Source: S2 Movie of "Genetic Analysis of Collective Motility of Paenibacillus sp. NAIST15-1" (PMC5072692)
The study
The authors isolated a rod-shaped, spore-forming soil bacterium, Paenibacillus sp. NAIST15-1, from weed roots. They film how it behaves on agar of different hardness and use gene disruption to ask what its motility on hard agar depends on.

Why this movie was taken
It is part of the basic description of wild-type cells on hard agar, and shows large clusters of cells; a companion movie (S1) shows small ones. Wild-type cells were spotted on a 1.5% agar plate (2×YT medium) and incubated at 37°C for 6 h. A coverslip was then placed directly on the leading edge zone of the colony, and the cells were filmed by video light microscopy. There is no fluorescent marker; the rods are individual bacteria and the plain background is the agar surface. Single panel, real time. The printed clock appears to run from 17:19:30 to 17:19:50, about 20 s. Scale bar 20 µm.

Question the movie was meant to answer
How do wild-type cells in large clusters, and the cells around them, behave at the colony's leading edge on 1.5% agar?

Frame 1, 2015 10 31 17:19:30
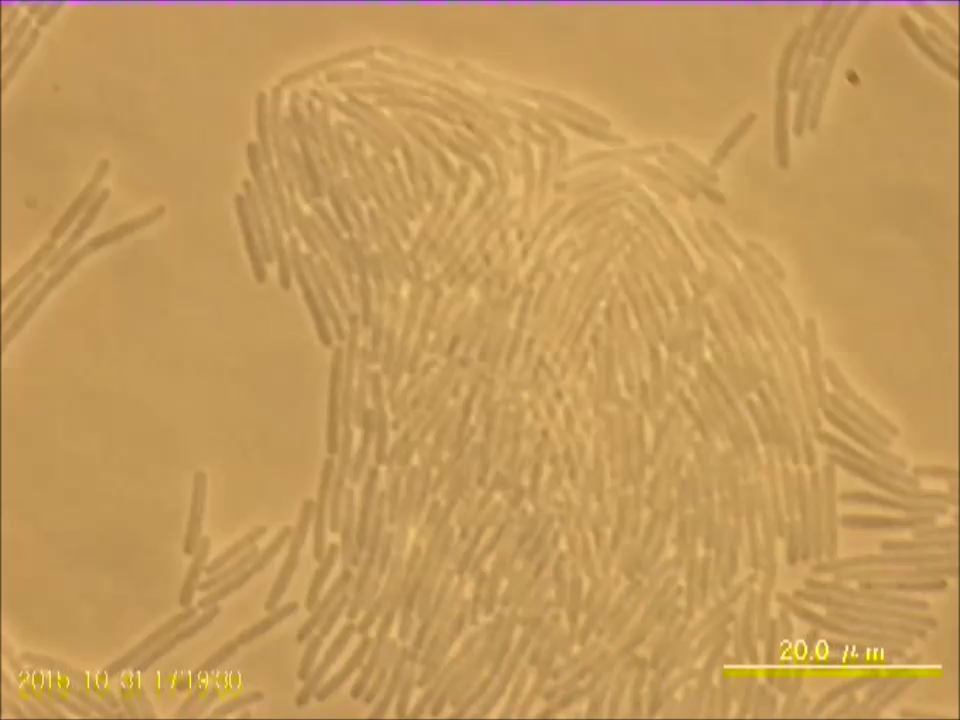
Hundreds of *Paenibacillus* rods, each roughly 1 µm wide and several µm long, are packed side by side into a large raft on hard agar, with smaller rafts and a few separate cells on the otherwise bare surface around it. In swarming bacteria generally, rotating flagella push cells through a thin liquid film. Crowding helps because neighbours share that fluid and align by contact, whereas an isolated rod is easily pinned by friction and surface tension. Agar at 1.5% yields little free water, so this strain probably relies on similar cooperation, perhaps helped by secreted material. Neither flagella nor secretions are visible here, and the coverslip may alter the film. The movie asks how a large cluster and its neighbours behave, as the baseline against which mutants can be judged.

At this moment the raft is strongly ordered: rods run along its long axis through the trunk and curve into arches beneath two rounded lobes, while those on the flanks lie nearly parallel to the border. This is the order expected of crowded, stiff rods, and the lobes could be advancing fronts, but one frame cannot show direction. Most cells can be resolved singly, suggesting a mainly single layer, less clearly so in the interior. Beside the lower trunk, bundles oriented crosswise meet the raft and may be joining or leaving it.

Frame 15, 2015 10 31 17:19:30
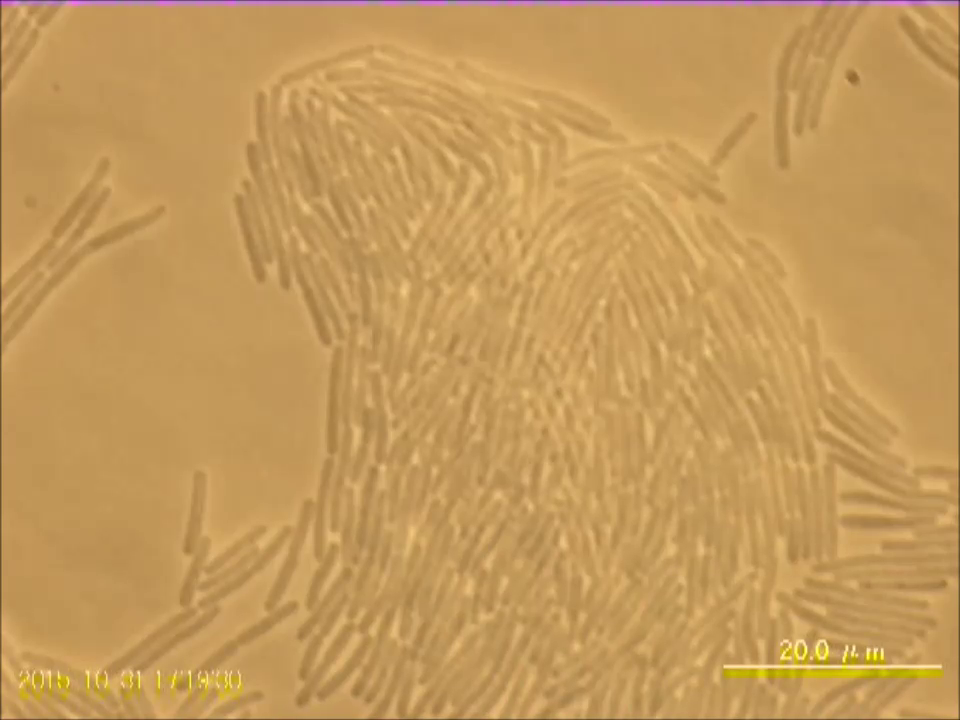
The raft is already creeping, but over this half second its cells move too little to be obvious by eye. Rods in the trunk slide forward by about 0.15–0.2 µm, a small fraction of a cell width, while the lone rod, the side branch of the forked bundle and the outer rods on the first lobe's flank stay within about 0.05 µm. Cells keep their neighbours, so the raft's order is unchanged.

Such a pace, a few tenths of a micrometre per second, is very slow for flagellated swarmers: *Bacillus subtilis* cells taken from a swarm run at about 31 µm/s in liquid (PMC7298715). Tight packing, a thin fluid film or the pressure of the coverslip could each hold this cluster back. The separate rods do not jiggle, suggesting that they are pinned to the agar rather than floating freely. Whether the lobes are advancing fronts, and whether the side bundles are joining or leaving, remains open.

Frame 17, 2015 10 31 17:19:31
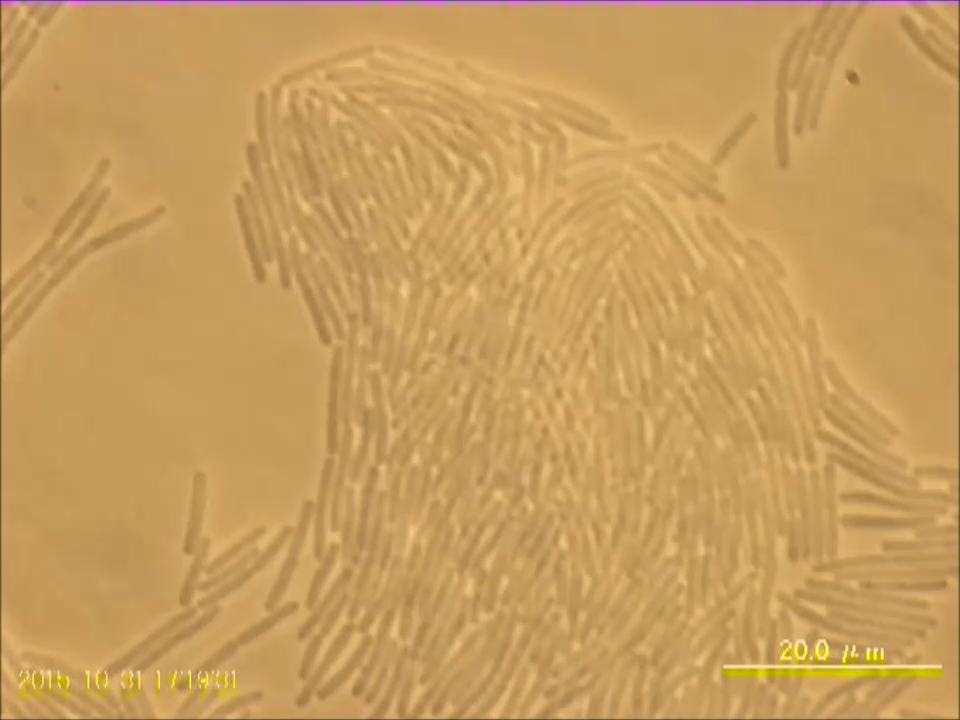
The raft and its neighbours look unchanged as the clock reaches its next second, which is expected because less than a tenth of a second has passed since the last frame. The arched rods of both lobes, the aligned flank cells and the crosswise bundles all keep the same neighbours, and the lone rod beside the second lobe has neither joined the raft nor left it.

At the creep already seen in the trunk, its rods would advance only about 0.03 µm in this time, too little to see. The interval therefore rules out a burst, but it cannot show whether the raft is moving or stalled, or whether interior rods slide past one another. It also says nothing about whether flagella are turning.

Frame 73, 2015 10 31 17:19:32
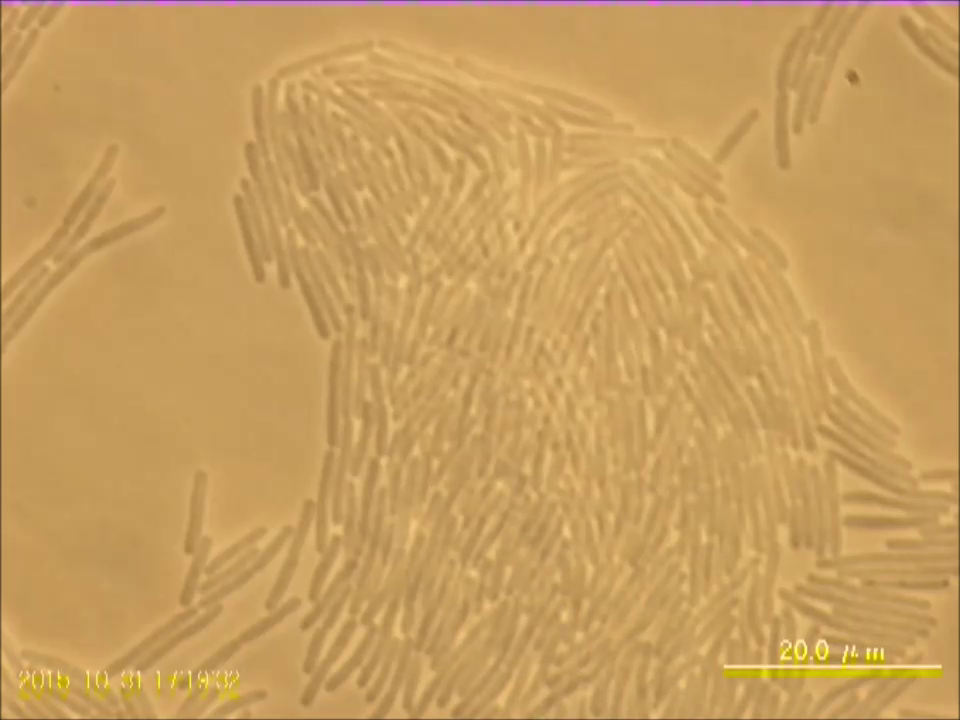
The raft is creeping, and its cells slide past one another rather than moving as a rigid block. Over about two seconds, trunk rods move forward by about 0.5 µm on the free side but by more than 1 µm on the opposite side, while both lobes' rims push out by only about half a micrometre. At the cleft, the second lobe's uppermost arched rods rise by 1–2 µm and flatten across the gap, while the first lobe's rim tips slip about 1 µm outward and partly toward the second lobe, so the cleft is narrowing from both sides. The outermost rods on the first lobe's free flank stay in place.

Nearby, two rods in the forked bundle advance about 1 µm along their length while the side branch stays still, so a small group can move too. One rod of the bundle beyond the lone rod slides back about half a micrometre, and some crosswise rods slip a few tenths of a micrometre away from the raft. The lone rod barely shifts. Lengthwise sliding fits self-propulsion, probably flagellar, with neighbours guiding direction and edge cells held by friction or surface tension. Growth is far too slow to explain it.

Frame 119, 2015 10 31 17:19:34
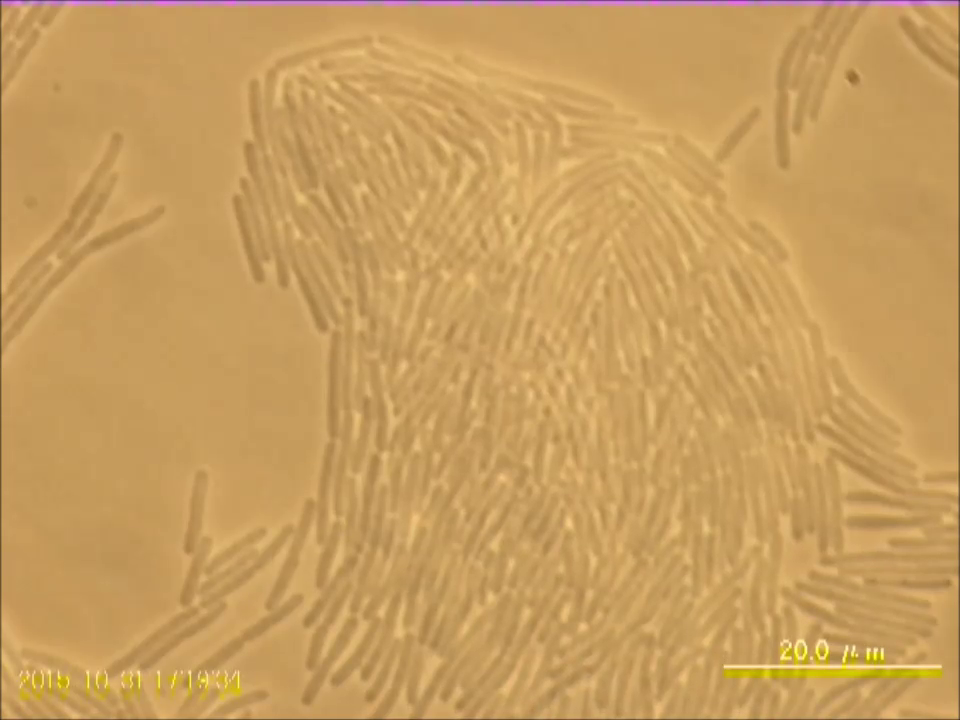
The raft is still creeping lobe-first, and this second interval in the same direction supports reading both lobes as advancing fronts. Over one to two seconds each lobe's crest moves outward by only about half a micrometre, whereas the trunk behind advances by about 0.5 µm on its free side, 0.7 µm in the middle and 0.8 µm on the opposite side. The outermost rods on the first lobe's flank stay put and the lone rod scarcely moves, so the advance is local and not a drift of the whole field. The crosswise rods slip about 0.2–0.4 µm along their length, away from the raft.

The leading rod of the forked bundle slides forward another micrometre or so along its axis, its partner less, while the side branch remains fixed. Such persistent lengthwise movement fits self-propulsion, probably flagellar. The raft's slower front may reflect resistance at the fluid edge and rods pushing in different directions beneath the arches. Coverslip pressure could also slow it, so these speeds may not represent an uncovered colony.

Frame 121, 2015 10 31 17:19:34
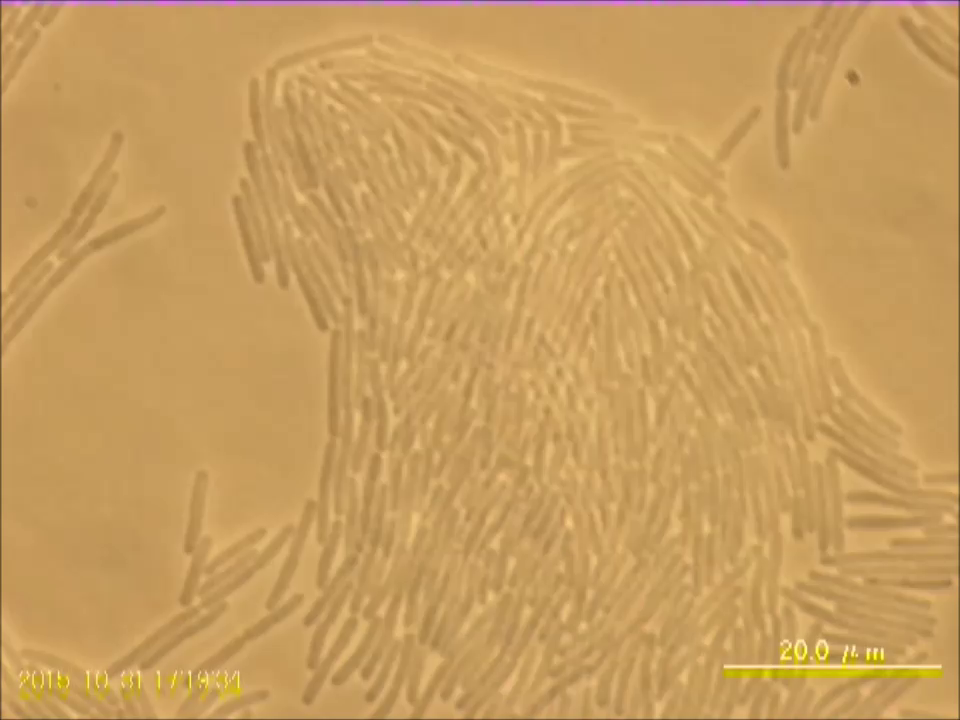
The raft shows no clear advance over this interval, which is well under a second because the clock has not ticked. Both lobe crests, the bridged cleft and the outer flanks keep their positions, and the crosswise bundles keep their contacts with the trunk. Beneath the second lobe's arch, interior rods differ subtly in outline, but any displacement is within a fraction of a cell width and cannot be separated from changes in image sharpness. The leading rod of the forked bundle may have crept another 0.1–0.2 µm along its axis, also near the detection limit.

This does not mean that the raft has stopped: at its recent pace of roughly half a micrometre or less per second, little displacement would be expected in so short a time. It does argue against a sudden surge or reversal. The cells keep their alignment, so the slow advance probably continues without breaking up the raft's order.

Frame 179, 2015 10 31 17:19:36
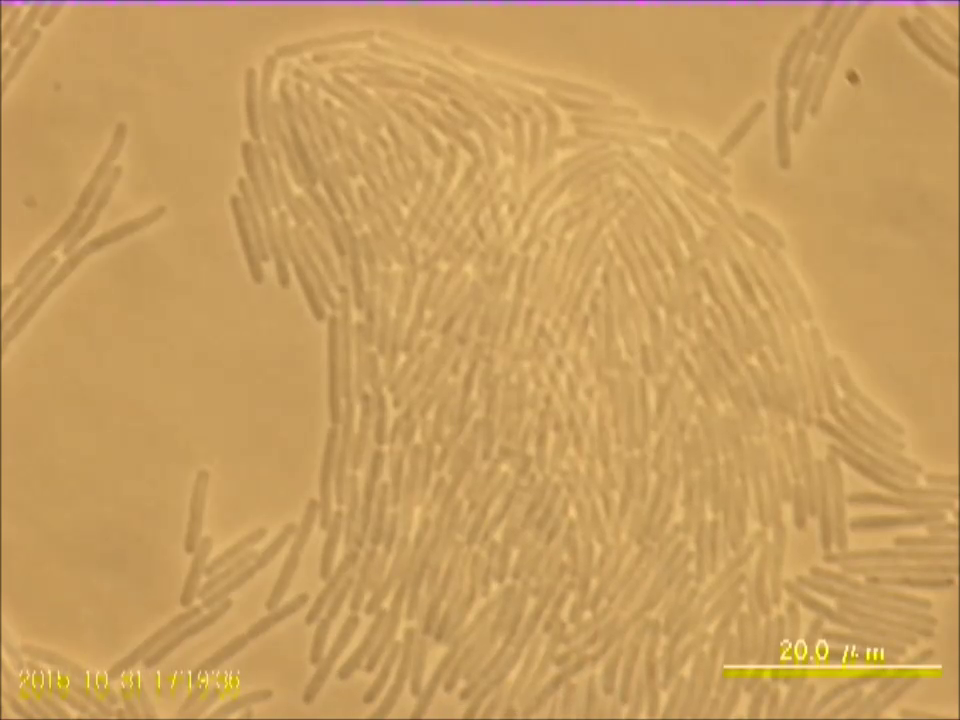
The raft is still creeping lobe-first, with most of the trunk sliding forward faster than the front it feeds. Over about two seconds both lobe crests move out by roughly half a micrometre, whereas trunk rods advance by about 0.6 µm along the free side, 0.9 µm in the middle and 1.1 µm on the opposite side. The trunk is thus shearing, slowest where it borders bare agar. Rods over the cleft now move mainly outward with the front, with little further sideways slip. Probably cells arriving from behind are deflected beneath the arches and spread sideways, because the fluid edge resists advance more than neighbours do.

The first lobe's flank is not wholly pinned: its foremost rod slips forward nearly 1 µm while the outer rods behind it stay put. The lone rod beside the second lobe also moves about half a micrometre along its axis, away from the advancing raft edge; it may be pushed, or be swimming once fluid reaches it. Both leading rods of the forked bundle slide about 0.6–0.8 µm, yet the side branch remains still, which rules out drift of the whole field. Crosswise rods beside the trunk creep up to about 0.4 µm lengthwise, away from the raft.

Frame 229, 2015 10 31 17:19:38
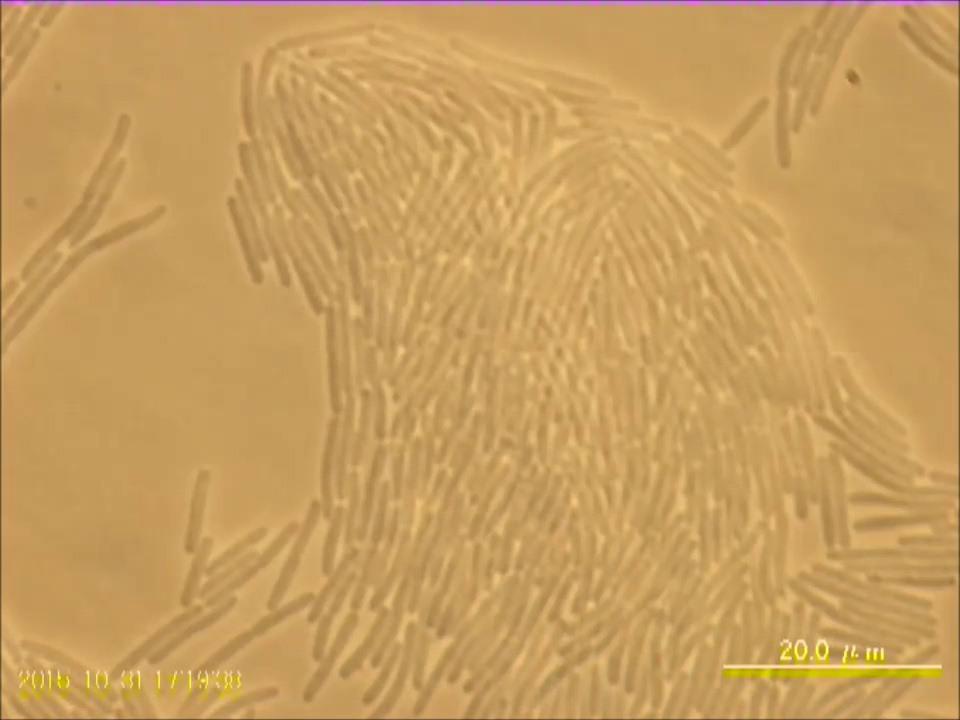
The raft keeps creeping lobe-first at a nearly constant pace, as expected if many cells push steadily against a resisting edge. Over about two seconds both lobe crests gain roughly another half micrometre. Trunk rods slide forward by about half a micrometre along the free side, keeping pace with the front, but by 0.8–0.9 µm in the middle and on the opposite side, still outpacing it. The rods over the cleft again move outward with the crests, hardly sideways, perhaps because they have wedged against the second lobe.

The first lobe's foremost flank rod advances again, by over half a micrometre, but the outer rods behind it stay nearly fixed. Near the lower trunk, one oblique rod slips about 0.3 µm lengthwise toward the raft's flank, so neighbours there may be joining, whereas on the opposite side the crosswise rods nearest the trunk slip up to 0.4 µm away from it. The forked bundle's two leaders also glide 0.6–0.9 µm past their static side branch. Motion without raft contact favours self-propulsion, although flagella remain unseen.

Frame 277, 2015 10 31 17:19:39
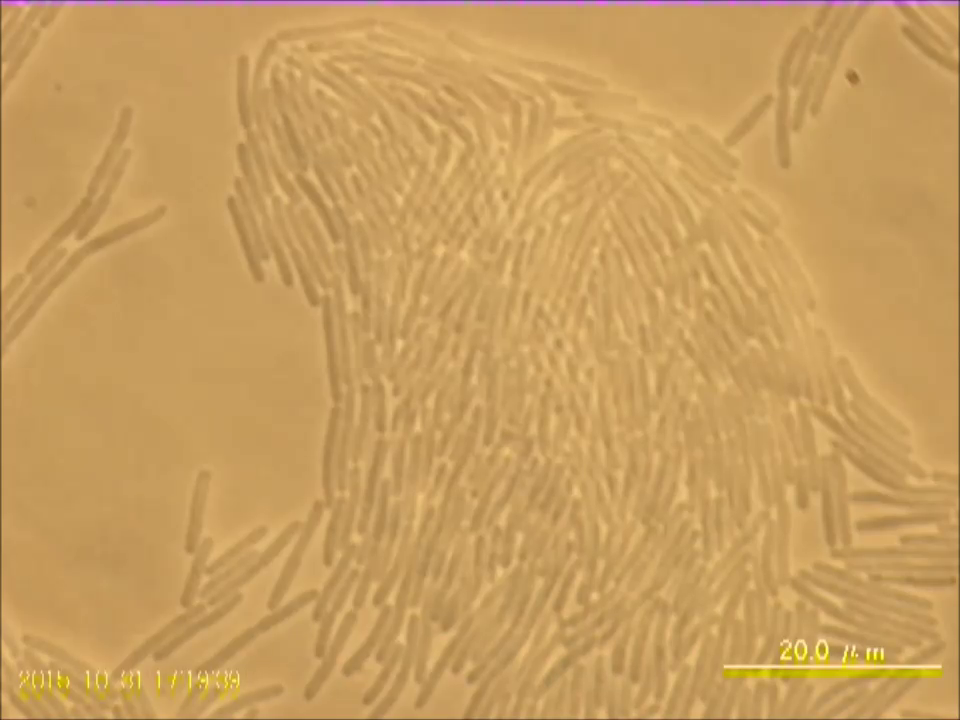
The raft keeps creeping lobe-first at about the same pace, so its drive and the resistance at its edge remain in rough balance. Over one to two seconds both lobe crests gain another half micrometre or so, while trunk rods slide forward by about 0.6 µm on the free side and 0.9 µm on the opposite side. The first lobe's foremost flank rod advances about 0.7 µm, while the outer rods behind it remain fixed, leaving that cell progressively more exposed.

The lone rod slips about half a micrometre along its axis, matching the raft edge beside it, and its far tip now almost touches a neighbouring bundle that does not move in this interval. Moving in step with the edge favours passive pushing or carriage by advancing fluid, though its own propulsion is not excluded. If contact follows, it could link the raft to that bundle.

The forked bundle's leaders again slide 0.7–1 µm without touching the raft, and one oblique rod beside the lower trunk slips about half a micrometre toward it. The side branch remains still, and the crosswise rods shift only about 0.2 µm, again away from the raft.

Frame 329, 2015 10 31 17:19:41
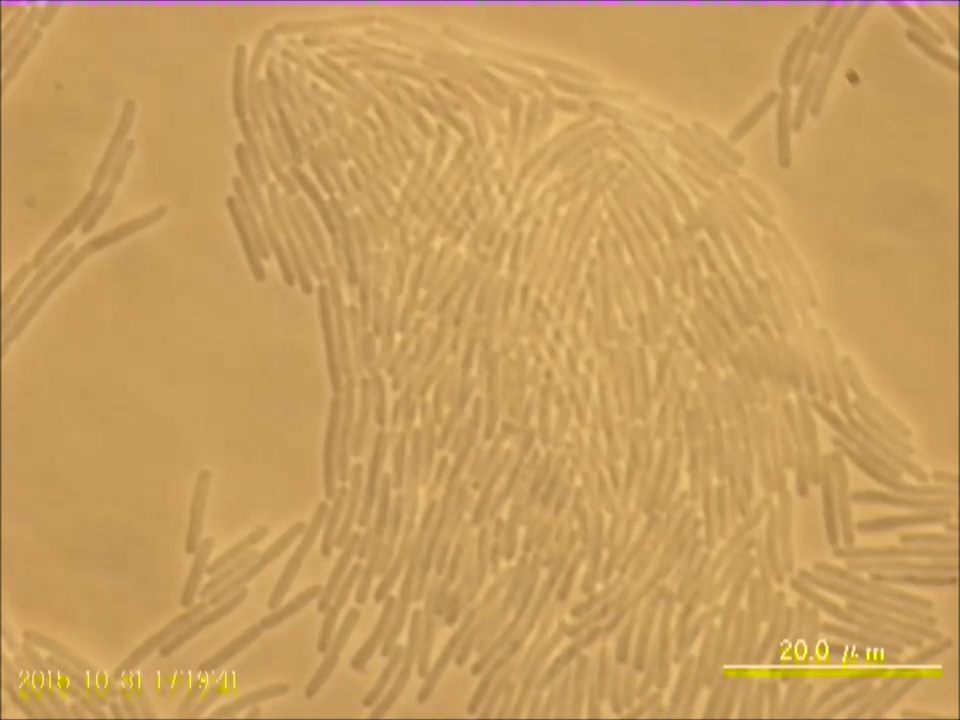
The raft keeps creeping lobe-first, and its interior shears against neighbours that stay fixed, so the advance comes from rods sliding lengthwise and not from the whole sheet being carried. Over one to two seconds the first lobe's crest gains about 0.4 µm and its foremost flank rod about 1 µm, while the rods behind it barely move. Rods on the trunk's free side slide forward about 0.6 µm. On the opposite side trunk rods move up about 1 µm past a short upright pair, which holds still, and crosswise bundles that hardly shift. These are among the fastest rods in the trunk, so contact with stationary cells does not slow the stream there; the drag is greater on the side that borders bare agar.

The lone rod moves another half micrometre or so, and its far tip now appears to meet the neighbouring bundle, which is not visibly displaced. Whether it will be blocked or align is undecided. The forked bundle's leaders advance 0.7–0.9 µm, and two oblique rods beside the lower trunk slip about 0.4–0.6 µm toward the raft, supporting gradual recruitment there, though neither has clearly merged.

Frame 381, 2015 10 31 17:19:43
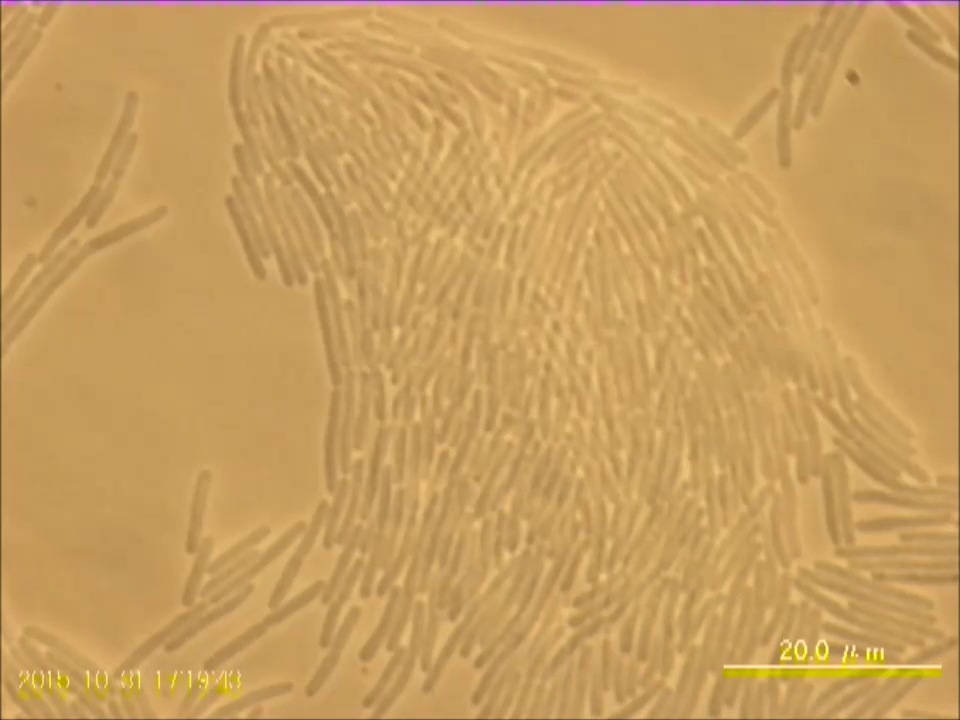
The raft keeps creeping lobe-first at its earlier pace, with cells in the trunk still sliding past a partly fixed margin, so propulsion and edge resistance stay balanced. Over one to two seconds the first lobe's crest gains about half a micrometre and its foremost flank rod about 1 µm, while the outer rods behind that cell stay put. Trunk rods move up by about 0.5 µm on the free side and 1 µm on the opposite side, yet the upright pair and crosswise bundles beside them hold nearly still.

Contact with the neighbouring bundle has not blocked the lone rod: it slips another 0.3–0.4 µm. The bundle's outer rod, which it touches, is not displaced, but a rod just behind that one slides about 1 µm lengthwise, away from the bundle's free end, and the gap beside it lengthens. Contact may have set it moving, or it may be gliding on its own. The forked bundle's leaders advance 0.7–0.8 µm past their static branch, again without contact with the raft, favouring self-propulsion. Oblique rods near the lower trunk slip about 0.3–0.6 µm toward the raft without clearly merging, so recruitment remains probable rather than shown.

